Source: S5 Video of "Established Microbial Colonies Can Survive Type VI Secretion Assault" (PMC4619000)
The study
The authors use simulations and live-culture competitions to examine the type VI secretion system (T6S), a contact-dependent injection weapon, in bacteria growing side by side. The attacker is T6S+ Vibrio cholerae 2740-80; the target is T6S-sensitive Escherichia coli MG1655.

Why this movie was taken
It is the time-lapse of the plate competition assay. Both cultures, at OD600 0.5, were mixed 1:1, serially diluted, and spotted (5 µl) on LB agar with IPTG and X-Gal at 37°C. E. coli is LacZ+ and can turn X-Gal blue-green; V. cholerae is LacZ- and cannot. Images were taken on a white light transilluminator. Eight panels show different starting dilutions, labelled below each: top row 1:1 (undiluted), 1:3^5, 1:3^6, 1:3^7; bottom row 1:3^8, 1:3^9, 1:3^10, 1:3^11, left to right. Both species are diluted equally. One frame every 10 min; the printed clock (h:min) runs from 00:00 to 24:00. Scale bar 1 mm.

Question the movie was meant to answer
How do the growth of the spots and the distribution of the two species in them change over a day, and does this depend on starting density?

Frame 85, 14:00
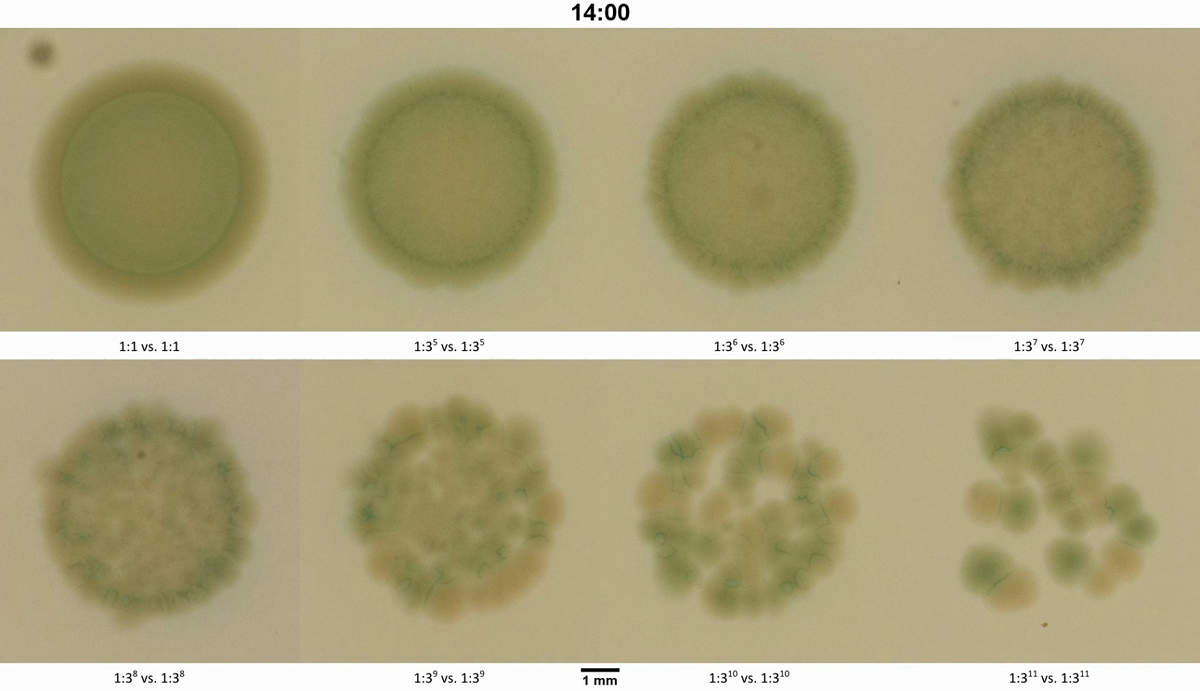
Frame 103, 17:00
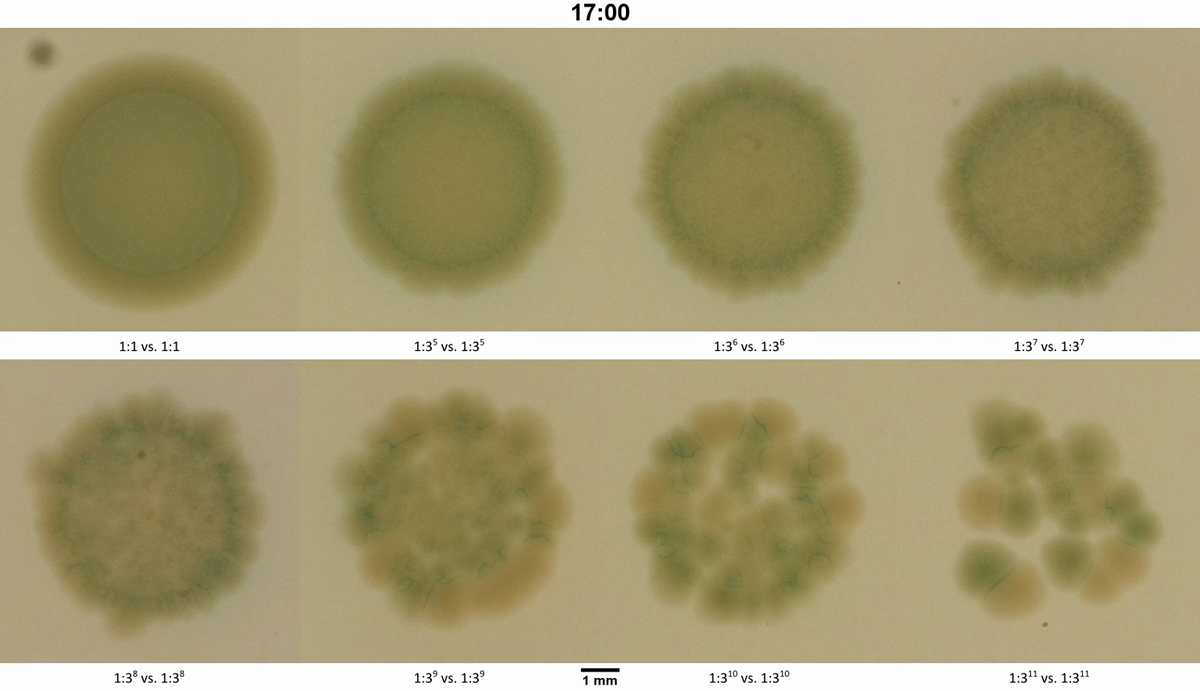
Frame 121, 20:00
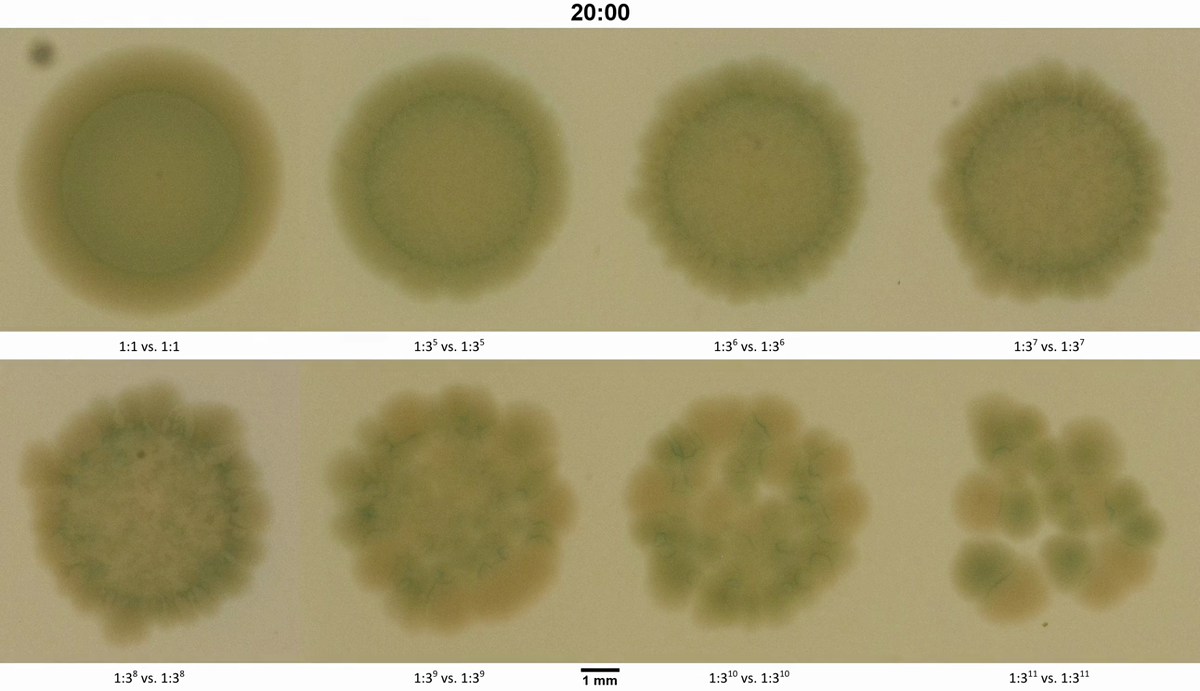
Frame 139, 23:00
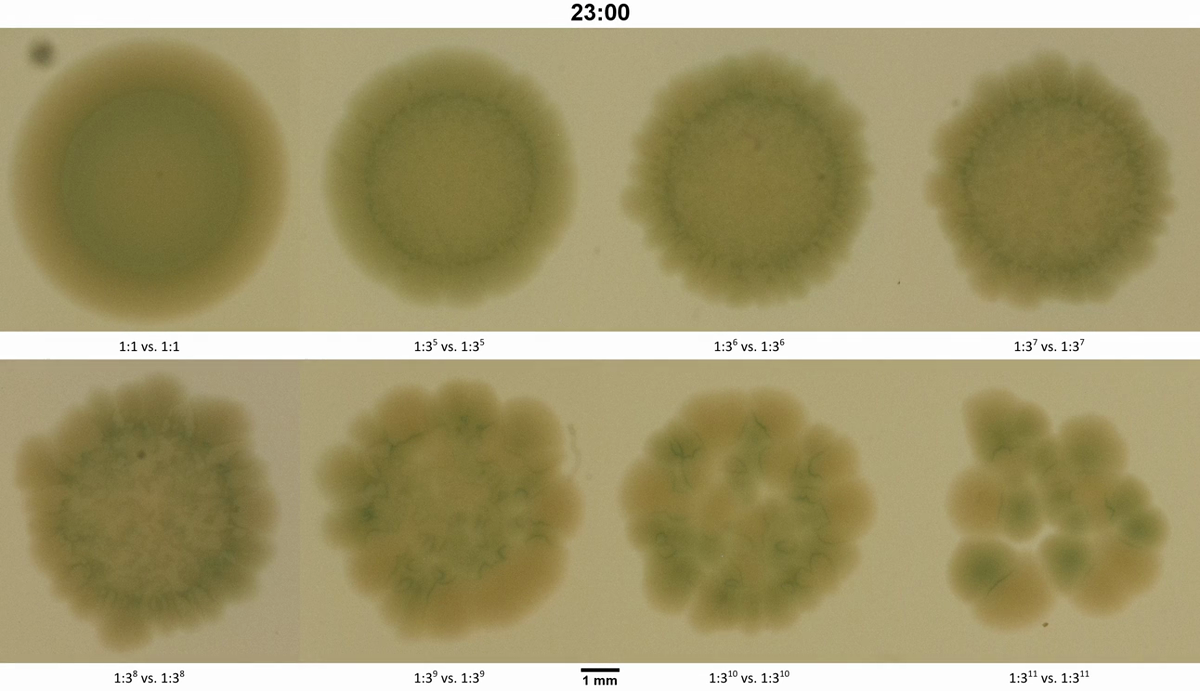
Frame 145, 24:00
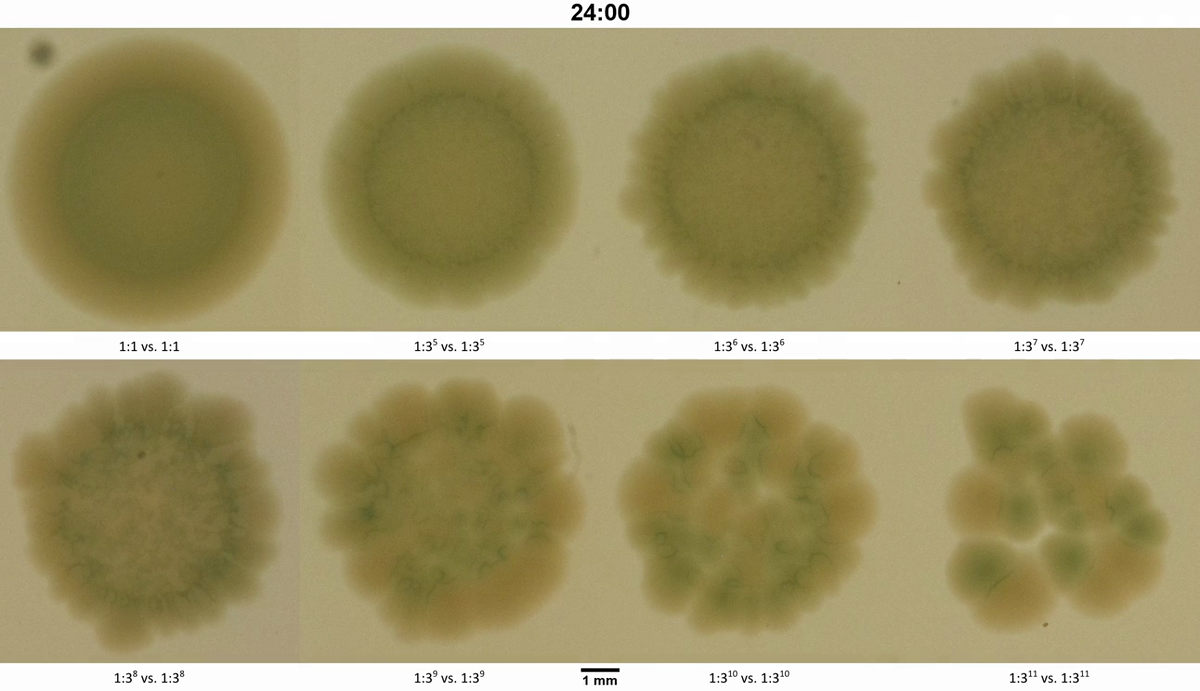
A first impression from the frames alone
Final spot size is not monotonic with starting density: intermediate dilutions end smallest although they started earlier than the sparser ones. Seen, as rough readings against the scale bar at 24:00: undiluted about 7.3-7.4 mm, 1:3^5 to 1:3^7 about 6.4-6.5 mm, but 1:3^8 and 1:3^9 about 6.8-7.0 mm across their lobes, despite becoming visible about 1-2.5 h later than 1:3^5 to 1:3^7. Footprints were similar, near 4.8-5 mm. A head start therefore cannot explain the order. Inference: the small spots are those with a continuous dyed rim, while the large ones have a tan fringe or tan lobes, so the species holding the front, probably faster V. cholerae, may set spread. Density would then affect colony size through who wins the edge. Lobes inflate the measured width, and wetting or local agar differences could contribute.

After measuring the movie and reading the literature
Spot-size rebound: one plate, position not controlled
On a single plate two sparsely seeded mixed spots ended 0.1-0.4 mm wider than three denser ones, but the next sparser spot ended smaller again, and with one spot per density and position on the plate uncontrolled, neither seeding density nor the species at the edge is shown to be the cause.

Mixed spots of V. cholerae and E. coli were seeded at eight densities, one spot each. The reader saw that two sparse spots finished wider than three denser ones that started earlier. That is true here: 3^8 and 3^9 end at 7.14 and 7.08 mm against 6.98, 6.84 and 6.75 mm for 3^5-3^7. It holds in blue and green at every threshold, but in red 3^9 falls below 3^5, and the 3^9-3^5 interval includes zero. Footprints were alike; the sparse spots overtake by faster fronts after 13 h.

The generalisation fails. The omitted spot, 3^10, is coherent yet ends at 6.67 mm, advancing at only 50 um/h. Size bumps at two spots, then drops.

The reader's cause, species at the rim, is not supported across densities. Tan sectors outpace green ones in 2 of 8 spots, 3^10 and 3^11, but in neither wide spot. Rim colour does not order the spots: 3^10 is as tan as 3^9 and slow, 3^8 nearly as dyed as 3^5-3^7 and fast. The dye ring of 3^5-3^7 marks the old footprint, not the front. Fig 4f shows relatively more E. coli at 3^8-3^9 than at 3^5. Single-species spots, the decisive test, do not exist.

What is left is a single plate. Background colour suggests that 3^8 ends one row and that 3^9 and 1:1 start rows. These 3 of 3 spots are faster than 4 of 4 inner coherent ones, and faster on the presumed free side. But the grouping was made after the fact. From 10 h the speeds overlap, 3^11 is fast though possibly inner, 3^5 might itself be a row end, 3^10 is lopsided without a free side, and late slowing is not milder at row ends. Position is therefore a leading confound, at about 0.4; chance or local agar adds about 0.25. The mechanism is untested.

Independent spots in Fig 4a-c show no rebound at 3^9, though their scale bars are poor. The nearest opened study, in E. faecalis, found that inoculum density hardly changes expansion speed (PMC8443724). Better growth with fewer neighbours is known in yeast arrays, though not at the wider 96-spot spacing (PMC10604075). The source paper reports composition, not spot size, in what I read. Replicates in randomised positions with single-species controls would decide; until then this is best treated as a plate effect of low interest.

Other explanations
1. Species at the front sets size across densities (reader; about 0.2). Tests needed: single-species spots at each density (absent) and rim census (colour only). For: with direction removed, tan rim sectors advance faster than green in 2 of 8 spots, 3^10 (rho -0.72/-0.79, shift p 0.03, the minimum possible) and 3^11 (-0.41/-0.70, p 0.07/0.03). Against: no relation in 5 of 8 (1:1, 3^5-3^8) and opposite sign, not significant, in 3^9 (+0.43/+0.47, p 0.17/0.27); so neither of the two wide spots shows it. Across 7 spots rho -0.46, p 0.29; 3^10 has as tan a rim as 3^9 (red/blue 0.33) but is slow; 3^8 (0.40) is nearly as dyed as 3^5-3^7 (0.43) but fast. Fig 4f, read by eye: E. coli/V. cholerae about 0.02 at 3^5, rising to about 0.2-0.3 at 3^7-3^9, so the wide spots hold relatively more E. coli overall, not less. Whole-spot counts do not give the rim. Young isolated tan and green colonies did not differ in size (n 6-12).
2. Sparse founding spares nutrient for the edge (about 0.1). For: 3^8 and 3^9 have fewer founders. Against: 3^10 should then be largest; sparser spots slow down more, not less (3^10 0.43, 3^11 0.38).
3. Drop size, lobes, threshold or halo (about 0.05). Against; only the red-channel reversal of 3^9 vs 3^5 is in its favour.

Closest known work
Nearest: PMC8443724 (passages opened). E. faecalis two-strain colonies over three orders of inoculum density: sparser seeding thickens sectors and delays appearance, expansion velocity changes little. Same: density series, mixed spots, front speed. Differs: no T6S, replicated, no bump. Left as new: only an unreplicated two-spot bump in a T6S pair.
PMC10604075 (passages opened): fission yeast pinned on agar; colonies with fewer neighbours grow larger and faster, and blank central positions create a new 'edge'. Same: the positional effect proposed here. Differs: yeast; seen in 384- but not 96-format, whose wider spacing is nearer this movie's, which weakens the analogy.
PMC9122948 (passages opened): founder density and position set strain share in B. subtilis colony biofilms. Differs: in passages seen, share rather than spot size.
PMC11922317 (passages opened): droplet-edge crowding changes V. cholerae T6SS killing of E. coli. Differs: killing, not spread.
PMC6839403 (search abstract only): contact-dependent inhibition in expanding colonies.

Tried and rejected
All-channel growth curves: false stall of 3^5-3^7 at 10-14 h from the teal halo; replaced by blue. Pixel-noise correlation across seams: true and false seams alike. Edge texture match 3^7/3^8: none. Halo at panel edges as a sign of cropped-out neighbours: inconclusive. Late-slowing test of neighbour drain: came out against it. Raw rim colour vs speed in 1:1 (rho 0.74): vanished once direction was removed. Young colony size vs colour: no difference, n 6-12. S1 and S4 videos: cell scale, no spots.

